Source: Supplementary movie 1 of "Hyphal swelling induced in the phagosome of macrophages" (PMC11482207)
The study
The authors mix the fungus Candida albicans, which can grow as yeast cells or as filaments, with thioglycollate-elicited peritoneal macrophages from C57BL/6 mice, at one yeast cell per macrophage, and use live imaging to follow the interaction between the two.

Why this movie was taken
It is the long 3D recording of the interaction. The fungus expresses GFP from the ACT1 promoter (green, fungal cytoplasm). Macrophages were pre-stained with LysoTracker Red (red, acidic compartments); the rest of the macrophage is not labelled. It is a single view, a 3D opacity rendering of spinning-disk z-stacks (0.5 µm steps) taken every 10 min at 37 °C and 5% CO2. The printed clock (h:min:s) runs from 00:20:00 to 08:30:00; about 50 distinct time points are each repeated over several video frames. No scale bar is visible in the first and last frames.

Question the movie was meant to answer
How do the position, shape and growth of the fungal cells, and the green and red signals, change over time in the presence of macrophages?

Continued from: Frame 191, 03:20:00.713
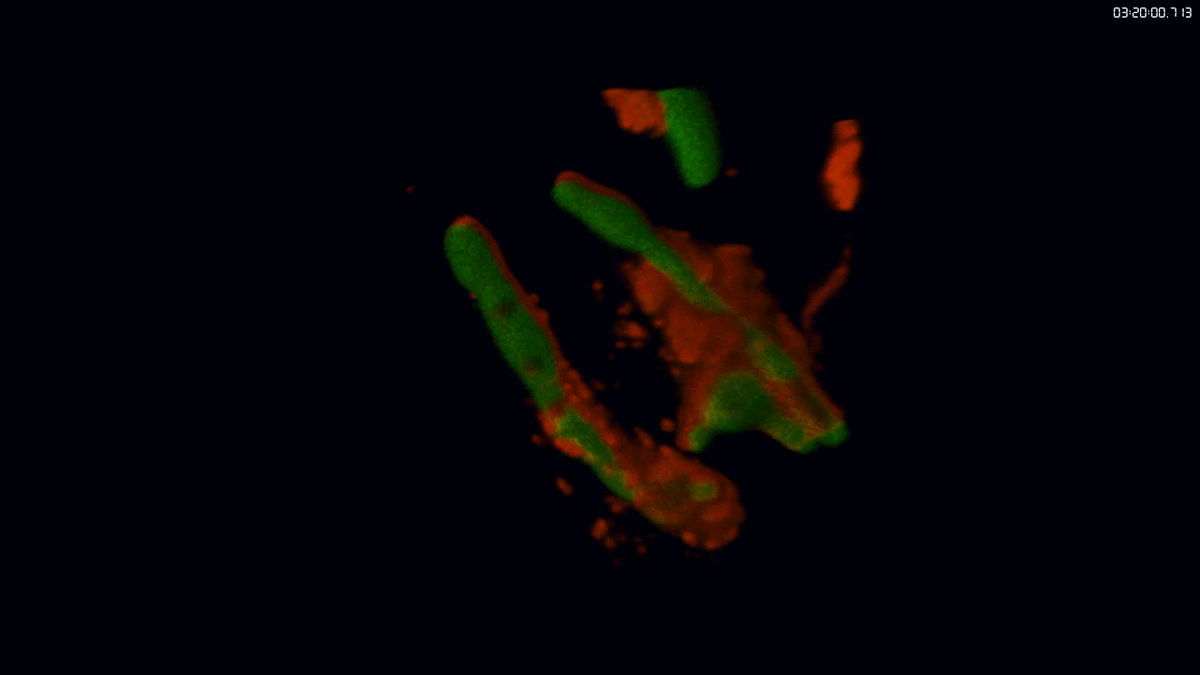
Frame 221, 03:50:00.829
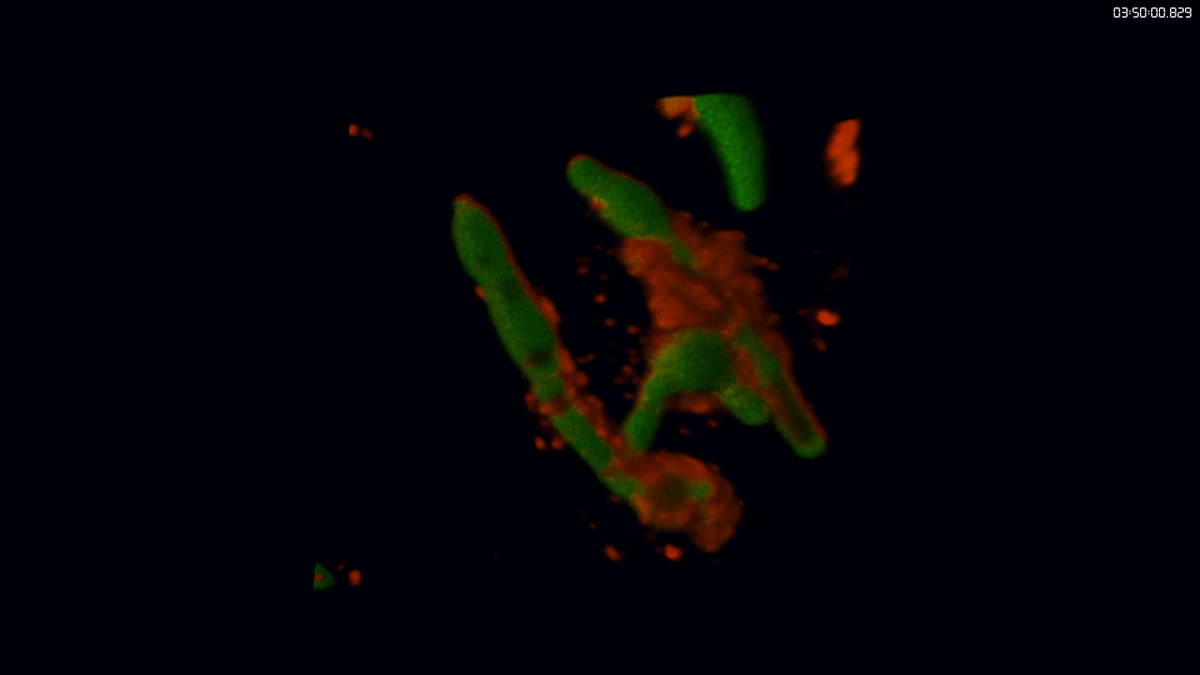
The larger macrophage appears to have snapped the folded *Candida* hypha. The ends of the fold still lay close together at 03:30, but by 03:40 they sit about one mother diameter apart, and they stay apart at 03:50. The shaft keeps its full length while sliding away from the basal stub, which fits breakage better than further bending or new growth, although a connection hidden by acidic compartments or outside the volume is possible. In other work, folded hyphae fracture at septa and some break (PMC8053999). Both pieces retain GFP, so any break probably sealed.

The shaft no longer extends at its tip. Instead its tip half swells, from about two-thirds to four-fifths of a mother diameter in width, while the stretch behind it stays thin. Growth there may therefore have become less polarised, or the wall may be yielding.

Meanwhile the mother's second outgrowth gains about half a mother diameter, mostly after 03:40, and emerges largely free of LysoTracker; some of the gain may be rotation. Acidic compartments now hide the shaft's middle, so a second break there cannot be judged.

The first enclosed hypha lengthens slightly and keeps its narrow GFP gap without separating. The third filament extends farther into view as its adjoining acidic signal shrinks.

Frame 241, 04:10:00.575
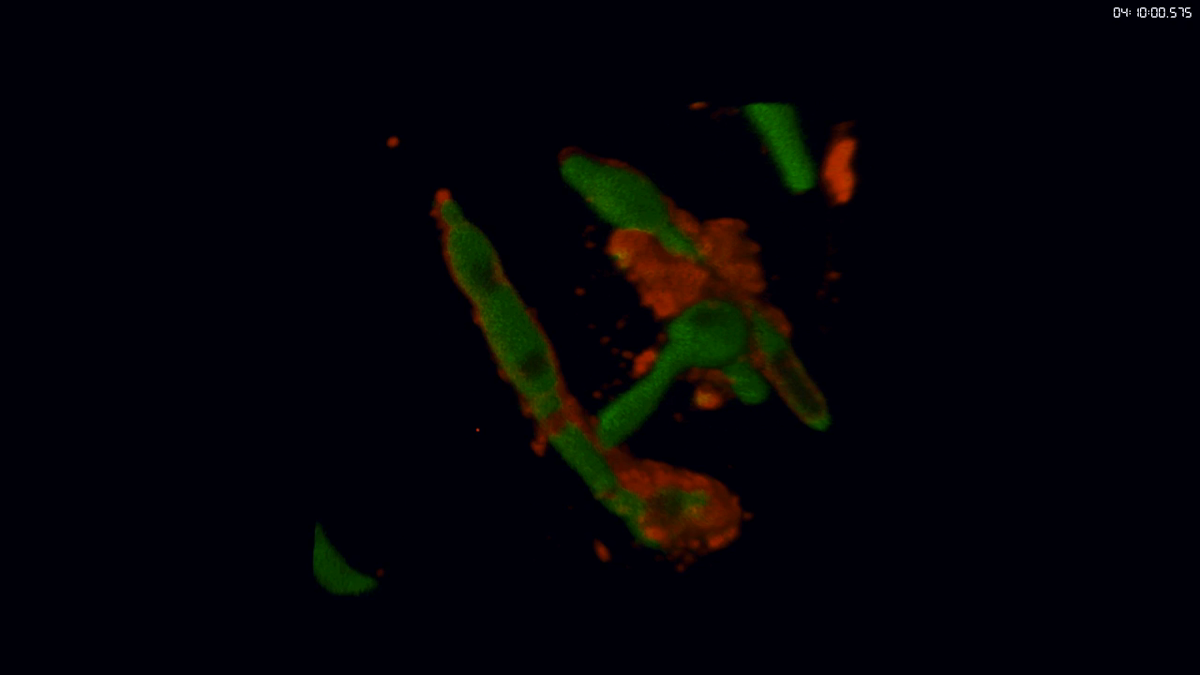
The *Candida* mother keeps growing after the apparent break. Its new filament gains a little over half a mother diameter, mostly after 04:00, and now touches the first enclosed hypha. Some of the gain may be flatter orientation, because the mother shifts and turns as well. LysoTracker has largely cleared from this mother while the macrophage's acidic body becomes more compact, so the macrophage may be losing its wrap here; a change in depth could look similar.

The basal stub and the severed-looking end of the shaft remain apart, strengthening the case for breakage. The shaft's end compartment has a GFP-poor core within a GFP rim. That fits an enlarged vacuole, though damage is possible.

The first enclosed hypha pushes a narrow new tip from its broader apex, capped by an acidic compartment. Its GFP-free holes and narrow gap persist, so polarised growth continues without separation at the gap.

The third filament swings away from its former acidic partner's position toward another acidic body, weakening the case for firm attachment.

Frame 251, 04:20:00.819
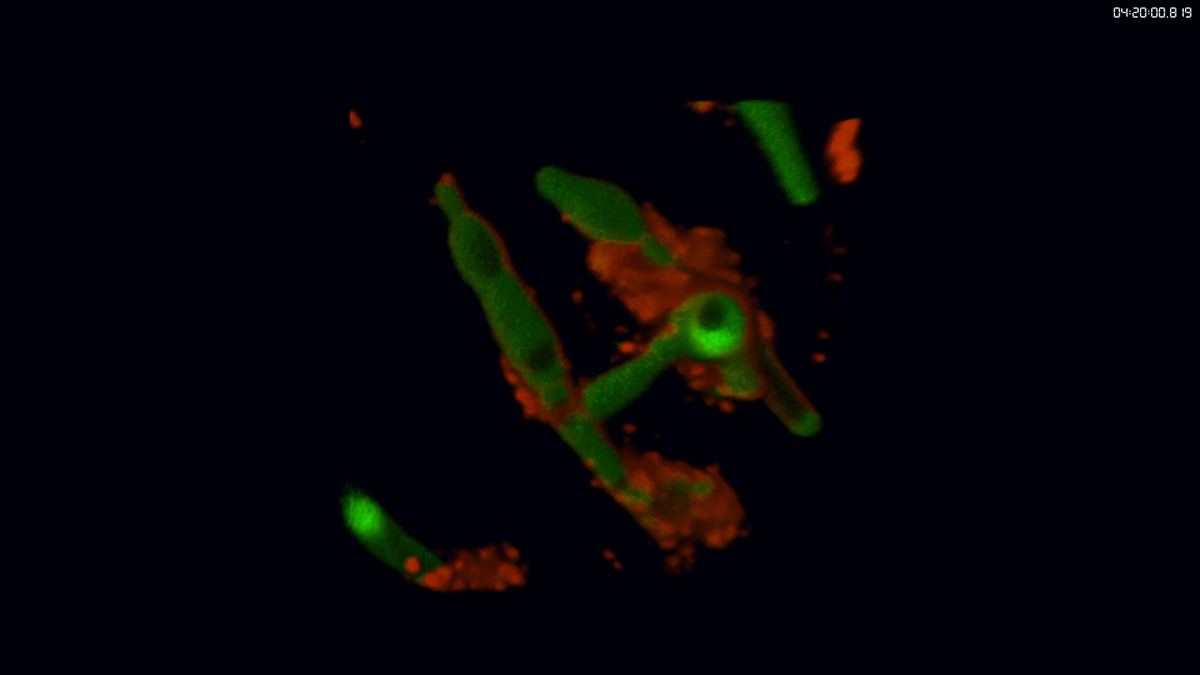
The larger macrophage is redistributing its acidic compartments around its *Candida* rather than letting go. LysoTracker now borders the mother's far side and veils the basal stub, which has moved nearer the shaft's end, so my suggestion that the wrap was being lost is weakened. Stub and shaft still appear separate. The shaft's end compartment keeps GFP mainly at its tip, as its GFP-poor core grows. Vacuole expansion or loss of cytoplasm could each explain that.

The mother now shows a distinct round GFP-free vacuole with bright cytoplasm beside it. A fainter hole was already present, so the volume edge cutting the cell may have exposed it. Her new filament swings but gains little length, perhaps because it abuts the first enclosed hypha.

That hypha's narrow tip lengthens slightly, so growth continues, while acidic vesicles hide more of its base.

A fourth filament, previously a sliver, comes into view with acidic vesicles clustered at one end, suggesting another macrophage contact.

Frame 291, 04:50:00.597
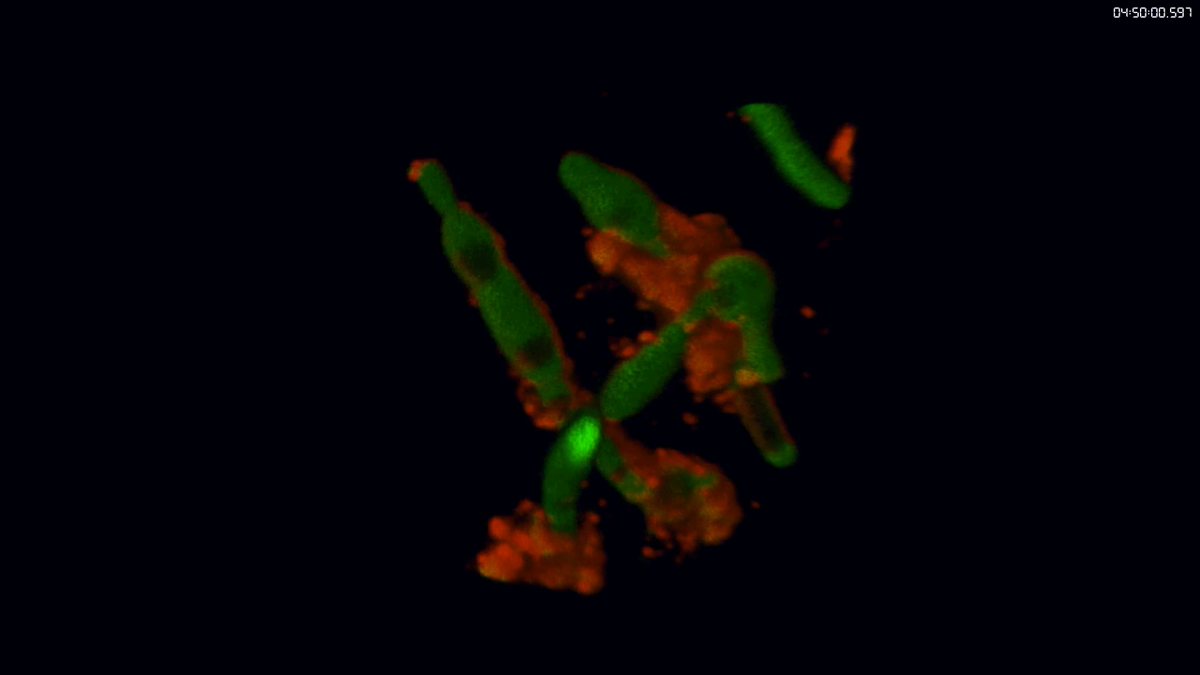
The fourth *Candida* filament swings toward the group while its base stays with another macrophage, so three fungi now overlap in this view. Between 04:20 and 04:30 the free end sweeps across roughly five filament widths, but the acidic body shifts by only about one and mainly comes further into view. This is a pivot about an attached base rather than clear transport by a crawling macrophage. Bending by the macrophage, tilting, or passive drift could each cause it. The base is buried among LysoTracker vesicles, which fits contact or partial uptake, but the single view cannot show whether the filament touches the other fungi.

The first enclosed hypha still grows, its narrow tip lengthening by roughly half beneath an acidic cap. Its old GFP gap now lies behind the newcomer, so separation there cannot be judged.

The mother's second filament swings and broadens, and gains about half a mother diameter in view, mostly by 04:40. Growth is likely, though some of the gain may be a flatter orientation. The apparently severed stub keeps GFP and looks longer and less veiled, which favours a sealed, living compartment that may be regrowing, but rotation contributes. The detached shaft end stays GFP-poor except at its tip. The mother's round vacuole fades from view as she shifts, supporting a volume-edge cut rather than a sudden vacuole change.

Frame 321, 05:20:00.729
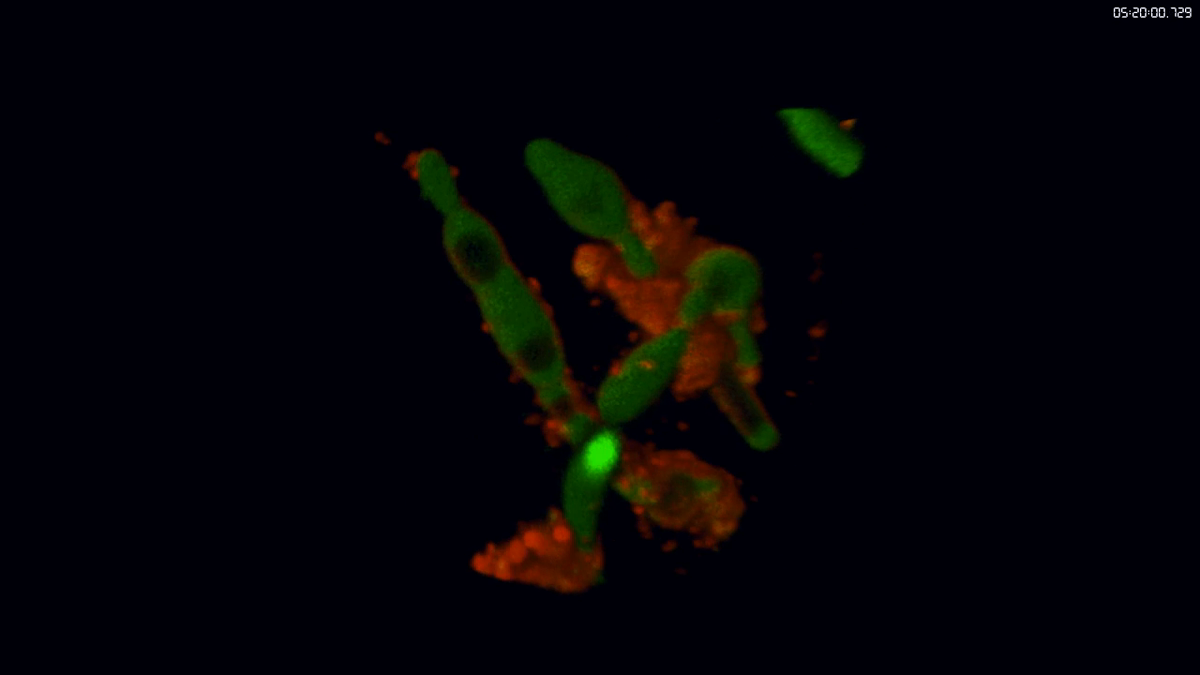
The larger macrophage keeps its grip around the broken *Candida* while uncovering another part of it. On the far side of its acidic body, the hypha's swollen tip half, now nearly as wide as the mother, shifts outward by about half a mother diameter. This again exposes the thin neck behind it, the unswollen stretch of the same shaft, which acidic compartments had partly veiled. GFP on both sides of the neck argues against leakage, and the tip half barely widens further, so most of its swelling is already done.

LysoTracker now bands the junction between mother and stub and caps the stub's end. The stub looks narrower and shorter, weakening my suggestion that it was regrowing. The mother's second filament has stopped lengthening.

The first enclosed hypha's narrow tip broadens slightly with little extension, while its upper GFP-free hole looks larger, consistent with vacuole expansion. Its basal gap is visible again, with GFP on both sides still aligned, so it has not clearly separated. The third filament appears to be leaving the volume.

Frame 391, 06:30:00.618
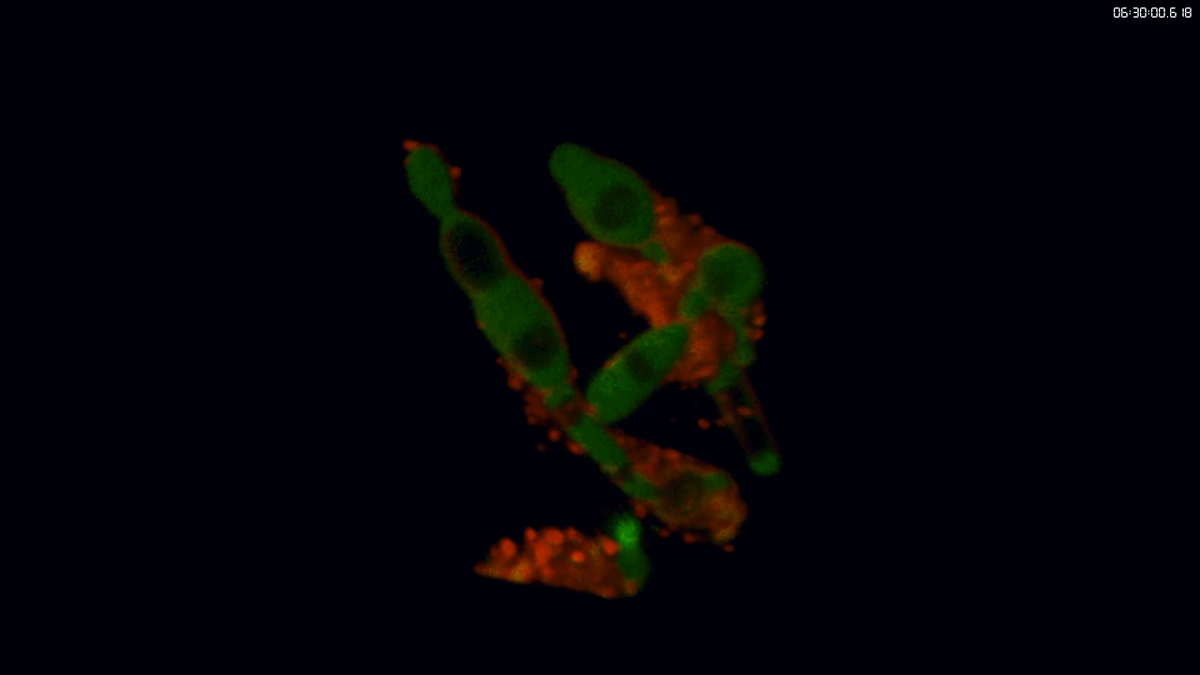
The fourth *Candida* filament pivots or slides past its macrophage and away from the group, mainly from about 06:00 to 06:20. Its free end retreats and its visible length roughly halves, yet the acidic body stays nearly in place and covers it no further. The filament's other end meanwhile emerges beyond the acidic body. Tilting or sliding of the whole filament explains both ends better than being pulled inward. The bright GFP patch becomes a ring, then shrinks, probably as depth changes and a vacuole comes into view.

This uncovers the base of the first enclosed hypha: a GFP-filled segment runs from the gap into the macrophage holding the mother. The gap is still bridged by aligned parts, so folding or separation has not followed there. Tip extension has practically stopped, and both the narrow tip and the main body widen instead, suggesting growth has become less polarised.

Round GFP-free areas also become clear in the mother's second filament and, later, in the swollen tip compartment, consistent with vacuole enlargement. The broken shaft end fares worst: GFP is now nearly confined to its tip, between LysoTracker-lined sides. That makes cytoplasmic loss more plausible, though a very large vacuole remains possible.

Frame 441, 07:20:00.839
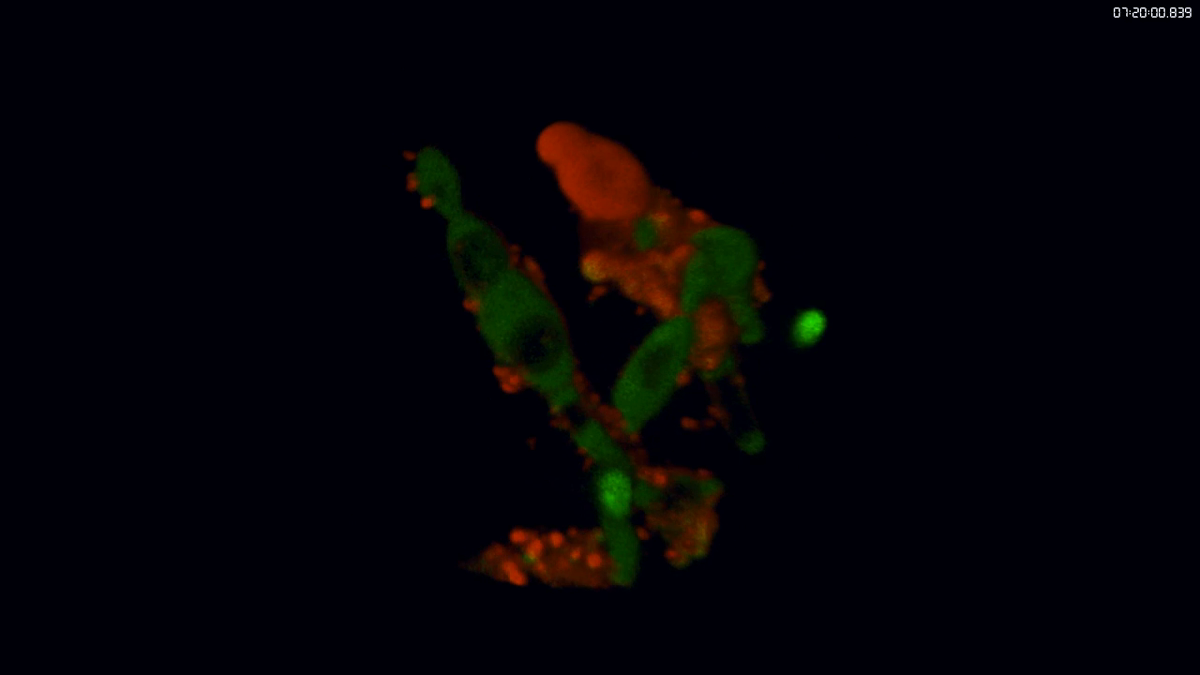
The folded hypha's swollen tip compartment has probably died: its plasma membrane appears to fail abruptly, and macrophage-derived dye enters. At 06:40 its GFP is displaced into a broad mass against the macrophage, consistent with cytoplasm spilling at the base. By 06:50 that GFP has gone and LysoTracker fills the cytoplasm around a still-dark vacuole, which then fills by about 07:10. This order suggests that the plasma membrane failed before the vacuole's barrier. The outline survives, so the wall probably persists. LysoTracker here may mean acidification or simply dye binding to dead contents; acid could also quench GFP.

The neck, mother and second filament keep GFP, so damage stays local, probably because septa sealed them off. The broken shaft end stays nearly empty.

The first enclosed hypha keeps its GFP and vacuoles without clear elongation. The fourth filament lengthens in view again toward the hypha's base, and such easy reversal fits tilting. A new GFP-bright cell or tip enters the volume nearby.

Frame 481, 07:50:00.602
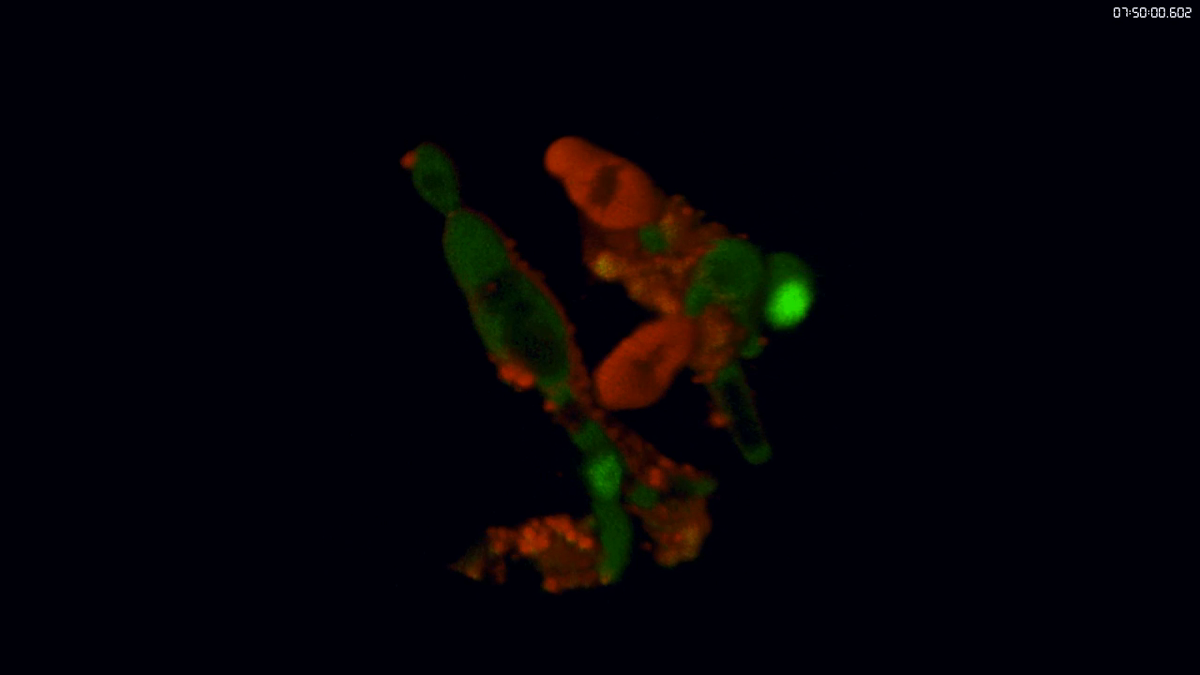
A second *Candida* compartment, the mother's second filament, has probably died in the same way as the swollen one. Its GFP fades sharply by 07:30, when small GFP patches lie just outside its tip, consistent with cytoplasm leaking there. By 07:40 LysoTracker fills the compartment, leaving a darker vacuole-like centre. The repeated loss of GFP followed by dye entry supports plasma-membrane failure, although acid quenching could contribute. The mother and the filament's short base still keep GFP, so a septum probably limits the damage again.

The first dead compartment develops a widening dark cleft, perhaps because its dead contents are shrinking or being degraded.

The broken shaft end now shows a continuous thin GFP rim and has not filled with LysoTracker, so a very large vacuole in a living compartment now looks likelier than cytoplasmic loss. The first enclosed hypha reorganises without elongating: by 07:30 GFP refills its upper hole while the lower one expands over more than a mother diameter in length, as if the vacuoles had fused or one had emptied. The new GFP-bright fungus comes up against the mother, growing or moving into the volume.

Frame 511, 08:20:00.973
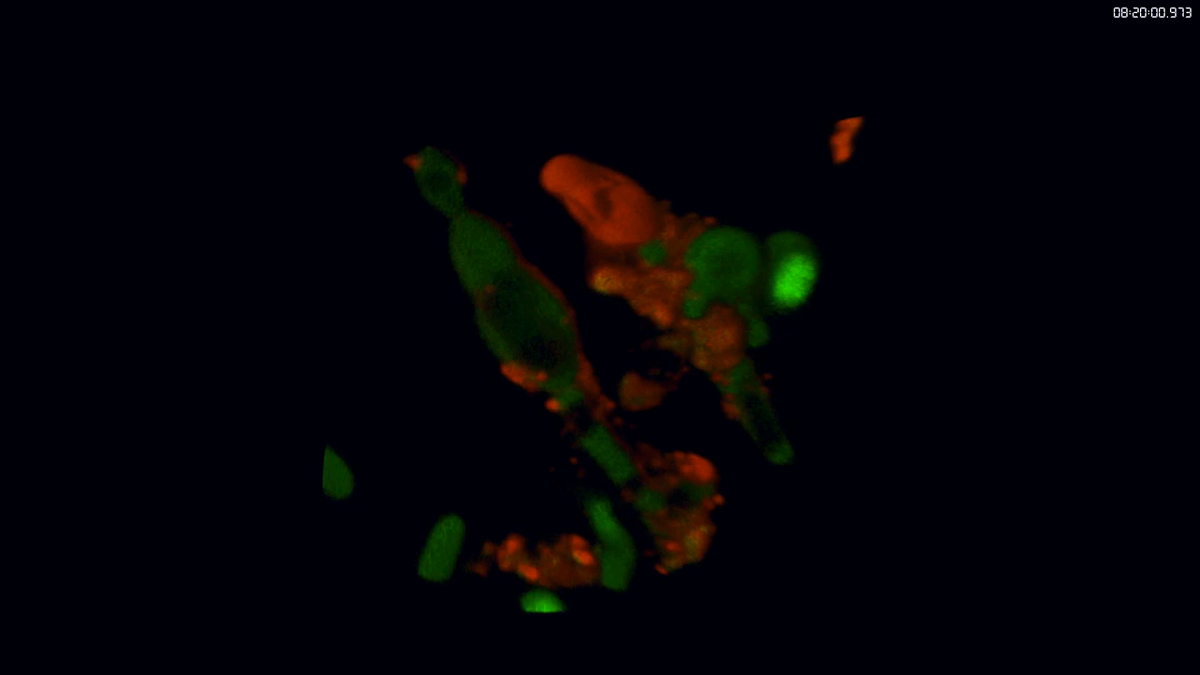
The dead second filament drops largely out of view in one step: between 07:50 and 08:00 only a small, dimmer LysoTracker-stained piece and a few specks remain, and these then barely change. Collapse of a failed wall or a break near the base could do this, but so could the filament tilting out of the imaged volume, since a dead compartment would not have to shrink so suddenly and then stop. Its neighbours stay put, yet it could have pivoted alone. These frames do not show wall failure. The first dead compartment keeps its outline while another dark cleft develops, consistent with its contents retracting or being degraded.

The mother keeps GFP, and a GFP-filled base of the second filament still projects from her, which supports septal sealing. The broken shaft end keeps its GFP rim, again favouring a large vacuole.

The first enclosed hypha remains GFP-positive without clear elongation. The fourth filament withdraws from its base by 08:20, and the bright patch between them disappears, so that patch was probably overlap.

Meanwhile three GFP-bright fungal parts without LysoTracker sheaths enter near the volume's edge, probably hyphae growing or moving in from outside. The two local deaths therefore have not cleared the fungus.

